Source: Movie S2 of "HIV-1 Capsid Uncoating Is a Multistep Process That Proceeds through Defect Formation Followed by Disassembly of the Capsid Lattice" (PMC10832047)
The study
The authors label single HIV-1 cores with two fluorescent markers and follow them in test-tube assays and in living cells, to learn where, when and how the capsid shell comes apart.

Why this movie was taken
It follows one core located at the nuclear periphery of a living GHOST(3) human osteosarcoma cell that expresses SNAP-Lamin B1 (nuclear membrane stain). The cell was infected with VSV-G pseudotyped virus. CA* is capsid protein click-labelled with SiR dye and reports the capsid shell; iYFP is a fluid-phase protein trapped inside the core and reports whether the shell is closed. Blue appears to be lamin; which of red and green is CA* and which is iYFP is not stated. The arrowhead presumably marks the core of interest. Large double-labelled foci in the cytosol are likely unfused viruses in endosomes. Confocal z-stacks (10 planes, 0.5 µm apart), about 10 s per time point. Printed clock 01:53 to 02:17, apparently h:min; its zero is not stated. Scale bar 2 µm.

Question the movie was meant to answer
Does the signal of either marker change in a core at the nuclear edge, and if so, when?

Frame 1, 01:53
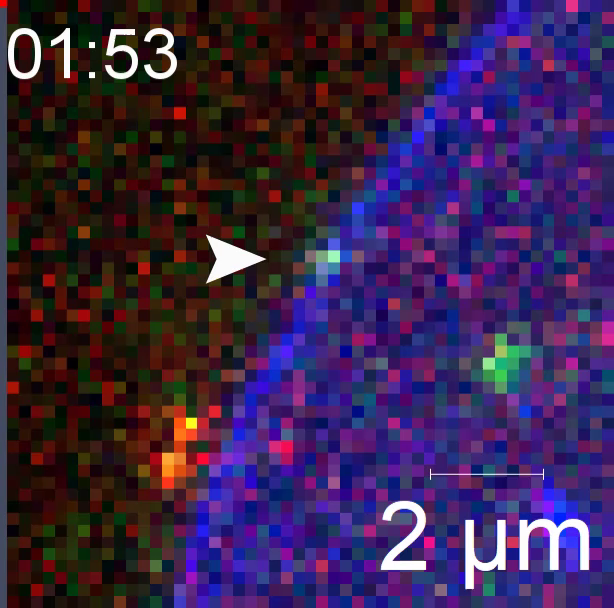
HIV-1 carries its RNA genome and replication enzymes in a cone of capsid protein, roughly 100 nm long, which must reach the nucleus and eventually come apart. Earlier work shows capsid binding motors, nuclear pore proteins and host cofactors, and that apparently intact cores can pass through pores; where the shell first opens is debated. The two markers separate opening from disassembly: trapped iYFP should escape within seconds through even a small breach, while CA* stays for as long as the lattice does, so iYFP loss before CA* loss would mean a cracked but largely standing shell.

At 01:53 the marked core is already at the nuclear edge, its faint spot overlapping the lamin rim, as expected for a core docked at or passing through a pore; pores themselves are unlabelled and below resolution. CA* dominates there and iYFP is weaker but probably present, so the shell is probably still closed. A second CA* focus with no clear iYFP lies about 3 µm inside the rim: perhaps an imported core that has lost its contents, though it is brighter than the marked core and could sit above or below the nucleus. A brighter cytosolic cluster just outside the rim carries both markers, mainly iYFP, and is probably unfused virus in endosomes.

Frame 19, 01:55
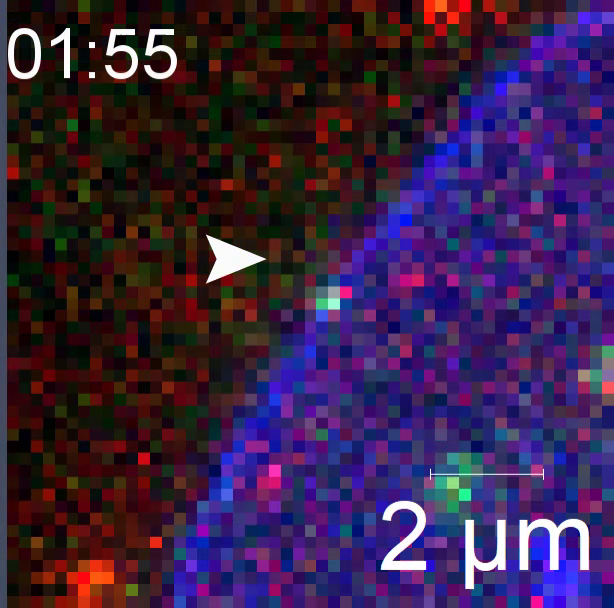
The marked core stays attached to the nuclear envelope for about two minutes, and I see no sustained loss of either marker. It shifts by roughly 0.8 µm, but the lamin rim moves with it, as does a small spot just inside the rim, so the core is riding a drifting nucleus. That fits tethering at a pore, though a 0.5 µm z-step cannot tell docked from just imported.

CA* and iYFP both recur in the core throughout, their balance swinging back and forth without a trend, as expected from noise in so dim a spot. The shell is therefore probably closed.

The CA* focus apparently inside the nucleus travels about 2 µm, well beyond the nuclear drift, so it is less constrained, or lies in cytosol above or below the nucleus. The cytosolic foci move micrometres within tens of seconds, consistent with motor-driven endosomes.

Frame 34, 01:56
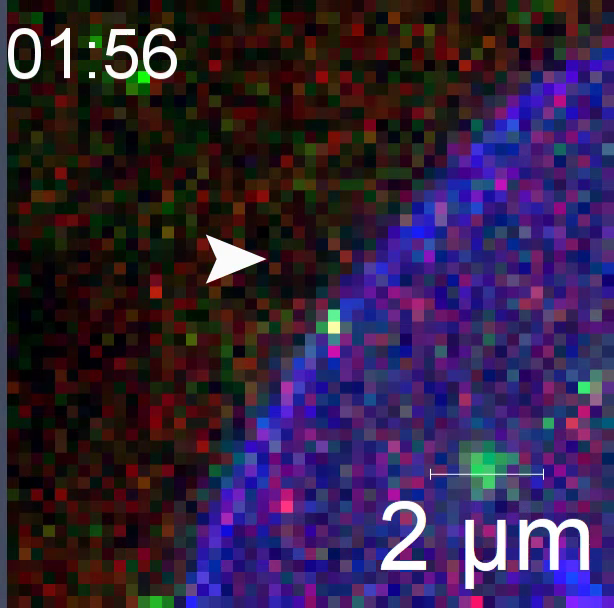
The core remains docked at the nuclear envelope and still shows no lasting loss of either marker, so its shell is probably still closed. Its signal fades midway through the interval, then recovers with both markers again overlapping at the lamin rim. That recovery argues against opening: iYFP that had leaked from a cracked shell would disperse and could not refill it. Photon noise or slight movement between z-planes explains the dip better.

The core moves about 0.4 µm, roughly with the rim and the small spot just inside it, which supports attachment to the envelope, probably at a pore. I see no clear step inward.

The focus apparently inside the nucleus makes one shift of under 1 µm, then largely follows the nuclear drift. This weakens my earlier suggestion that it might be in cytosol, though its depth remains unknown. Meanwhile the cytosolic clusters leave the field and fainter, mostly single-marker foci appear farther out, so cytosolic particles remain far more mobile than the docked core.

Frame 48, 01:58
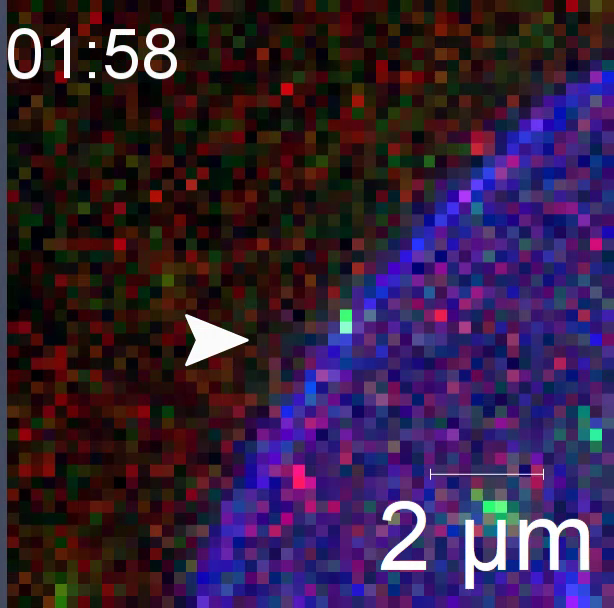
The core stays docked at the nuclear envelope, and both markers remain together there through 01:57, so a closed shell is still the simplest reading for most of this interval. The core moves only about 0.2 µm, along with the lamin rim. Its position flush with the rim, with no drift inward, is what I would expect of a core held at a pore. The arrowhead is re-placed near the end, but the core itself makes no matching jump.

At 01:58 CA* dominates and iYFP is about half its usual strength, although iYFP was strong moments earlier. This could be the start of a loss, since iYFP can escape a breached shell within seconds, but the balance has swung this far before and recovered. One time point cannot separate release from photon noise; only continued absence would.

The CA* focus apparently inside the nucleus persists and shifts about 0.9 µm, clearly more than the envelope beside the core, so it is still the less constrained particle. The few mobile cytosolic foci leave the field.

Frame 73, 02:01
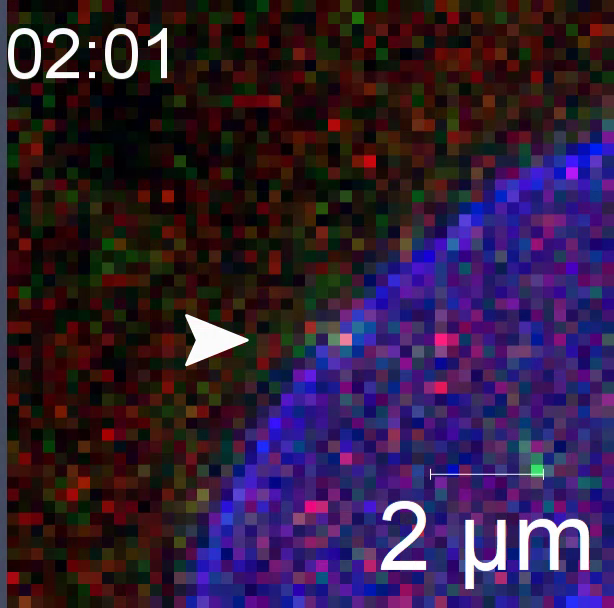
The core stays attached to the envelope, and its shell is probably still closed. The marker that was weak at 01:58 is back within seconds and overlaps the other one through 01:59 and into 02:00, so that swing was not the start of a loss. A breached shell could not recapture escaped iYFP. The balance then tips one way and, by 02:01, the other, with the spot looking dimmer. That dimming is no larger than earlier flicker.

The nucleus itself changes shape: the rim beyond the core recedes by about 1 µm and becomes more curved, while the core shifts only about 0.3 µm and remains on it. A small spot about 1.7 µm inside moves with the core, which supports tethering to the envelope, probably at a pore, rather than chance overlap.

The focus I had been following inside the nucleus is lost to view by 02:00. The one visible at 02:01 is probably a second, neighbouring focus that moved about 1 µm, so the two should not be joined into one track.

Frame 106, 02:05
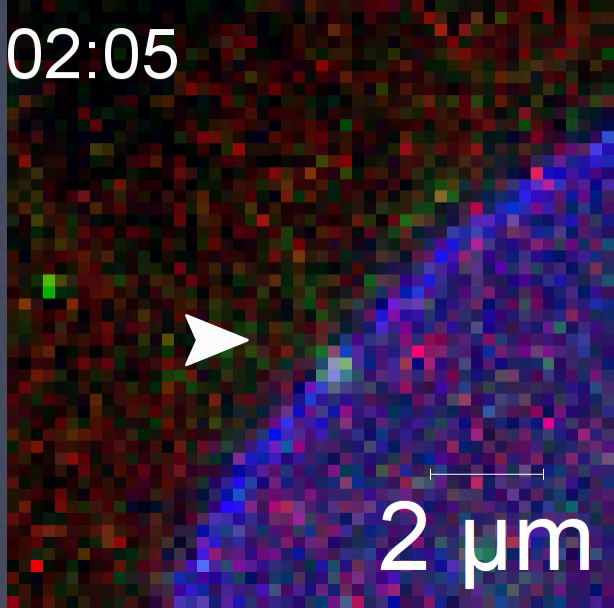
The core remains on the nuclear envelope with its shell probably still closed. The dimming at 02:01 was not a loss: CA* held and iYFP is back to full strength during 02:02, and both markers recur in the core through 02:04, sometimes one sampling pixel apart, too small an offset to show the contents separating from the shell. From late 02:04 to 02:05 iYFP falls to roughly half to two thirds of its usual level while CA*, though more spread out, does not fall. That is the pattern a breach would give, but the dip around 02:01 was as deep and recovered, so noise is still likelier; only continued absence would show release.

The lamin rim flattens beside the core and bulges slightly farther along. The core follows the local rim by about 0.5 µm without stepping inward, as expected if it is held at a pore. A diffuse CA* haze strengthens on its cytosolic side from about 02:02; it is more likely another capsid-bearing particle out of focus than protein shed by the core, whose own CA* is undiminished.

The remaining deeper focus fades to a faint, diffuse patch, perhaps leaving the imaged depth. Cytosolic foci still come and go rapidly.

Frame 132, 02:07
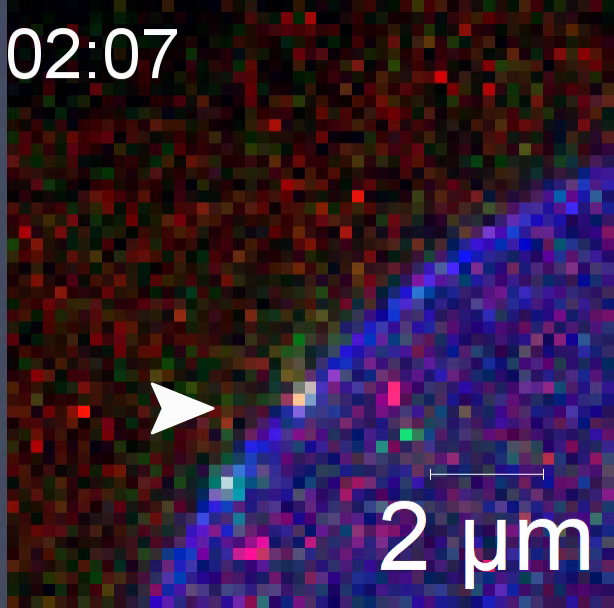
A second focus, rich in CA*, appears on the lamin rim at 02:07, while the first core stays attached with both markers still present. The newcomer is first seen nearly 3 µm away along the rim, closes to about 1 µm within tens of seconds, then lies about 2 µm away. Its iYFP is no stronger than on empty rim, so it is capsid without detectable contents: perhaps another core that has already opened, or a particle that trapped little iYFP. Appearing first at a distance argues against a fragment of the first core, although 10 s steps leave the track uncertain. The re-placed arrowhead does not settle which focus the authors follow.

The first core regained its iYFP soon after the weakening at 02:05, so that was not a loss. Its 0.8 µm shift approximately matches the rim and the small spot just inside, supporting continued tethering, probably at a pore with a closed shell. The new focus is less constrained.

The faint deeper focus is no longer seen at its place during 02:07. A compact CA* focus appears instead about 2.5 µm inside the core's position and moves about 1.2 µm in 10 s, too fast for nuclear drift, so it is probably a mobile particle above or below the nucleus and not clearly the same one.

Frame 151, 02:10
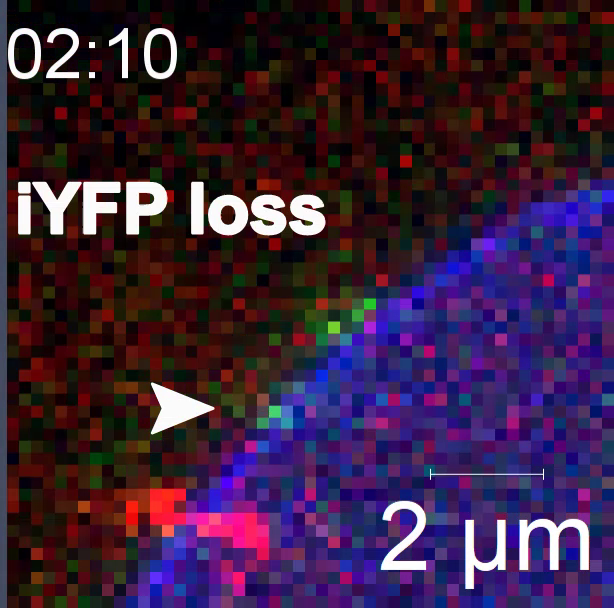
The docked core appears to crack open: at 02:10 one marker drops out while the other stays at the lamin rim, and the authors mark this as iYFP loss. The surviving signal must then be CA*, so most of the lattice still stands after its contents escape. Both markers overlapped through 02:08 and into 02:09, so the loss is abrupt, probably within tens of seconds. The core shifts only about 0.5 µm with the rim, so opening seems to happen at the envelope, perhaps at a pore. This single time point still resembles earlier swings that recovered; continued absence must confirm it.

A large iYFP-rich cluster sweeps past at 02:09 and overlaps the nucleus, probably endosomal virus above or below it; unfused virions should carry extra iYFP outside the capsid. Its glow may blur the exact timing. The earlier newcomer leaves along the rim, and another CA*-dominated focus appears, ending about 2 µm away on the other side.

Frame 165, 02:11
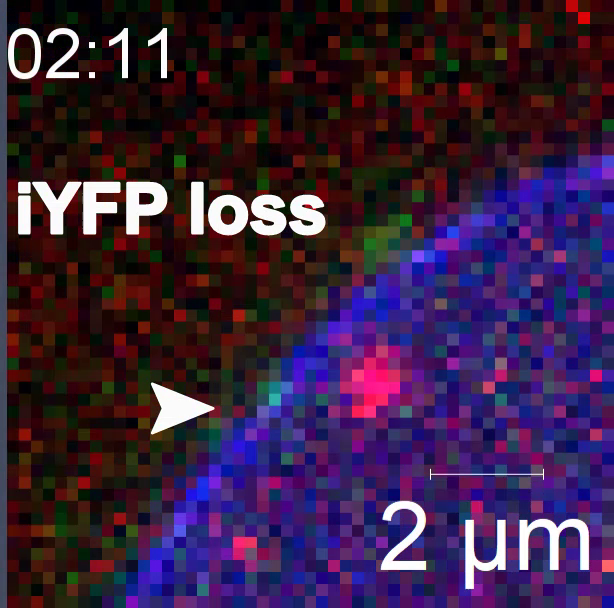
The core now behaves like a cracked but still standing shell. CA* persists at the lamin rim for about a minute, while iYFP does not return to the core, unlike in the earlier swings. This supports true release at 02:10, although only for this short interval. General bleaching is unlikely, since nearby particles remain iYFP-bright. iYFP is too large for the small pores within capsid hexamers, so its escape requires a gap or damaged patch. Growing viral DNA can strain the shell in vitro, but the cause here is not visible.

CA* flickers and looks weaker at 02:11, within its earlier range, so I see no lattice disassembly. The core shifts about 0.3 µm and stays on the rim, as expected if it is still held at the envelope.

Bright iYFP-rich clusters pass beside the core and across the nuclear outline within seconds, probably endosomal virus above or below the nucleus. The neighbouring CA*-rich focus slides away, to about 3 µm.

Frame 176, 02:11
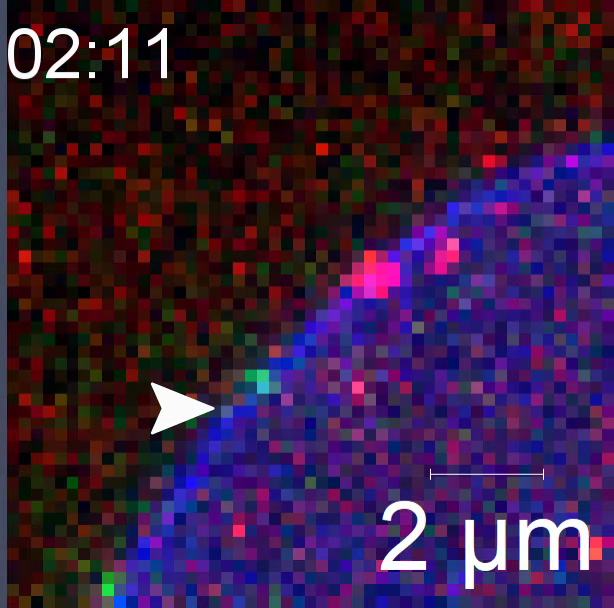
The opened core keeps its CA* lattice on the nuclear envelope, and iYFP shows no lasting return. CA* looked weak at the start but is compact and brighter within tens of seconds, so that dimming was flicker rather than the start of disassembly. A trace of iYFP beside the core is brief and no stronger than background. The clock still reads 02:11, so this adds less than a minute to the evidence for a breached, largely standing shell. The core shifts about 0.3 µm without stepping inward, consistent with continued tethering, perhaps at a pore.

An iYFP-rich cluster lingers about 2 µm from the core, over the nucleus. By the end, two iYFP-rich foci lie at or near the rim, about 2 µm or more from its last position; the cluster either moved and split, or left as others arrived. Such rapid change favours endosomal virus above or below the nucleus. The neighbouring CA*-rich focus slides farther along the rim and disappears, while another appears on the opposite side of the core.

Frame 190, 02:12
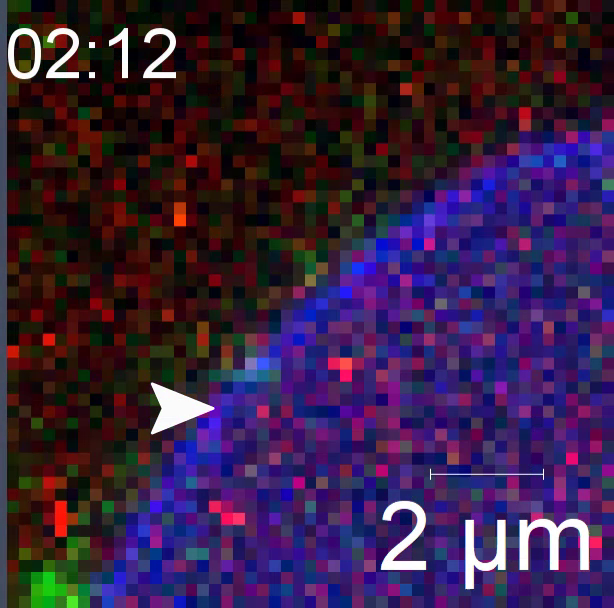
The opened core still carries CA* on the nuclear envelope throughout this interval, but toward its end the shell signal falls to about two thirds of its earlier level and spreads into a pale patch, still above the lamin rim. CA* was compact and bright into 02:12, then weakened over perhaps 20 to 30 seconds. This could be the first sign of lattice disassembly following the breach, but the spot has paled like this before and recovered, and a small shift in depth would look similar. Only continued weakness would show that the lattice is being lost.

iYFP makes no lasting return; a brief whitish flicker in the core is within noise. The core moves about 0.3 µm, roughly with the rim and two small iYFP-channel foci inside the nucleus, so it probably remains tethered.

The iYFP-rich foci at the rim vanish within seconds, as mobile endosomal virus would. More than 4 µm away, the CA*-rich focus gives way to a larger, brighter cluster just outside the rim, which argues against general SiR bleaching as the cause of the core's dimming.

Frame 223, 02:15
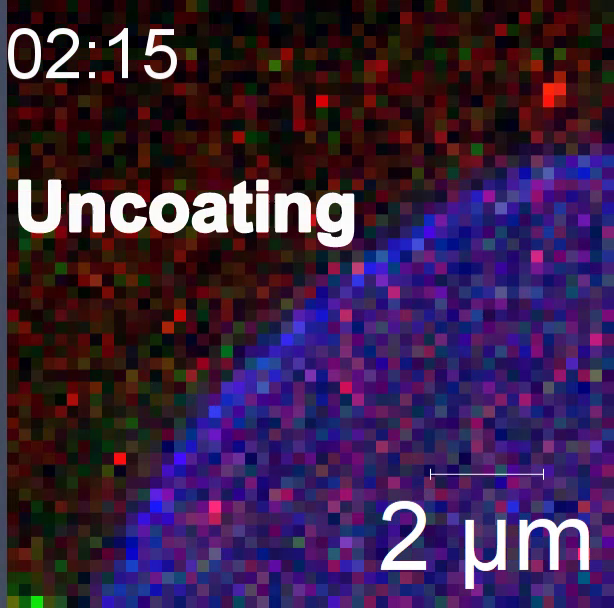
The opened core loses its capsid lattice progressively while still at the nuclear envelope. CA* falls to roughly half its 02:11 level during 02:13 and to well under half during 02:14, flickering on the lamin rim; by 02:15 it is no stronger than on empty rim, and the authors mark uncoating. The paling at 02:12 was therefore the start of this decline rather than a passing dip.

CA* outlasts iYFP by about five minutes, so the shell first cracked abruptly and then came apart over about three. Other work finds the same order: sudden content release then gradual lattice loss in vitro (PMC7854090), and in nuclei half the capsid signal gone about 8 minutes after content loss (PMC13223229). Subunits at the broken edges have lost neighbour contacts and may detach one after another, or the shell may break off in pieces, as electron microscopy of nuclear cores suggests (PMC8169111). The viral nucleoprotein complex, unlabelled here, would be exposed. No inward step precedes the loss, but I cannot tell which side of a pore it occurred on.

A slow shift in depth could mimic this decline; continued absence is needed. The nearby CA*-rich cluster moves along the outer rim and fades, with CA* still visible at the field edge, so general bleaching is a weak explanation.

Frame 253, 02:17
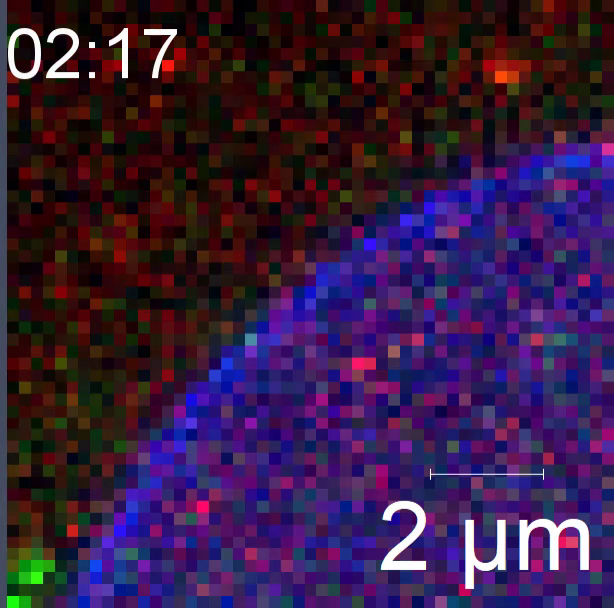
The core's CA* lattice is probably gone. No CA* focus returns to its place on the lamin rim between 02:15 and 02:17, whereas earlier dips recovered within tens of seconds. This strengthens the case for uncoating and for its order: iYFP escapes at about 02:10, then the breached lattice falls apart until about 02:15, both while the core is at the nuclear envelope. Freed CA subunits would be too dilute to see. A few CA could remain on the viral nucleoprotein complex below detection, and the unlabelled complex may have stayed or moved inward.

An iYFP-rich focus in the cytosol stays visible, and small iYFP-channel foci inside the nucleus keep recurring, one at steady brightness, so a general loss of focus is unlikely. Those nuclear foci show no clear CA*, so they are poor candidates for this core slipped inward, since it had already lost iYFP. Movement out of depth is not fully excluded.

A CA*-rich particle touches the outer rim late in 02:15, about 1.2 µm from the core's former place, then retreats outward within about a minute. It shows that CA* can still be detected, so bleaching is a poor explanation. It has no matching iYFP and is brighter than the fading core was, so it is probably another capsid-bearing particle passing by, not the core's lattice returning.

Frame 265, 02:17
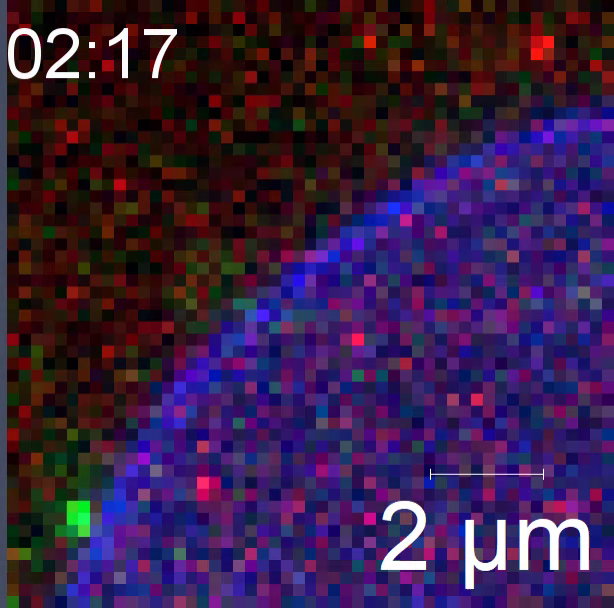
The core's lattice still shows no sign of return: no lasting CA* focus forms at its former place on the lamin rim, only brief flickers. The clock stays at 02:17, so this adds less than a minute to the case for uncoating. A faint trace of CA* recurs on the rim without iYFP, but it is no stronger than the scatter elsewhere along the rim, so it could be a small capsid remnant or simply background.

The iYFP-rich cytosolic focus persists, as do small iYFP-channel foci inside the nucleus, two of them about 1.5 µm from the rim and drifting roughly 0.4 µm with the nucleus, so the imaging depth has not been lost. At least one is probably the small spot followed earlier. They lack clear CA*, and the core had already lost its iYFP, so they do not look like this core slipped inward.

The CA*-rich particle briefly vanishes, then a CA* focus appears just outside the rim and stays beside it, showing that the capsid label is still readily detected. It is probably another viral particle held near the nucleus, with no clear iYFP partner to suggest a closed core.

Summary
HIV-1's capsid shell encloses the viral genome, and trapped iYFP and CA* report its opening and disassembly separately. From 01:53 the core stays on the lamin rim and follows the drifting, reshaping nucleus, probably tethered at a pore. Both markers flicker but recur into 02:09, consistent with a closed shell. At 02:10, within tens of seconds, iYFP falls to the level of empty rim and never lastingly returns, while CA* keeps most of its strength, so the shell has probably cracked while its lattice stands. CA* then declines progressively: it weakens from 02:12, is about half its earlier level during 02:13, and is no stronger than empty rim by 02:15, where uncoating is marked. No lasting focus returns by 02:17, so the lattice probably comes apart over about three minutes and is gone about five minutes after opening.

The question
Yes, both markers change, in order: iYFP is lost abruptly at about 02:10 and CA* more slowly, from about 02:12 to 02:15, both while the core is at the nuclear edge. The movie supports this without relying only on the authors' labels. Earlier iYFP dips lasted no more than about 20 seconds at background-like level, whereas after 02:10 it stays low for the remaining seven minutes. A small iYFP-channel spot in the nucleus keeps its brightness throughout, and other CA*-rich particles are bright at 02:15 and 02:17, so bleaching or general loss of focus explains neither step well. An iYFP cluster passing at 02:09 blurs the opening time by some 20 seconds. This is one dim core: whether a few CA remain, whether it moved in depth late on, and which side of a pore it occupied are unresolved.

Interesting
1. A bright CA* focus without detectable iYFP lies over the nucleus from 01:53, a second is seen by 01:58, and another CA*-only particle reaches the rim at 02:07. These may be cores that opened while keeping their lattice. Confidence is low, because depth is unknown, they move more than the nucleus, and they may never have held much iYFP. Orthogonal views, CPSF6 co-labelling and tracking from entry would test this.

2. The core follows the envelope for about 20 minutes, through both opening and lattice loss. This suggests a stable tether, perhaps to a pore, that may even influence opening. Confidence is moderate for tethering and low for influence. Nucleoporin labelling, Nup153 depletion or capsid mutants that bind pores poorly could test it.

3. The two losses have different shapes: iYFP goes in one step, CA* over minutes. A breach may leave a lattice that erodes from its edges or breaks off in pieces. A faint CA* trace at the core's expected position at 02:16 to 02:17 could be a remnant, but it is within the scatter along the rim. Confidence is moderate for the slow decline and low for a remnant. Averaging aligned traces from many cores, with labelled integrase to mark the nucleoprotein complex, would test both.

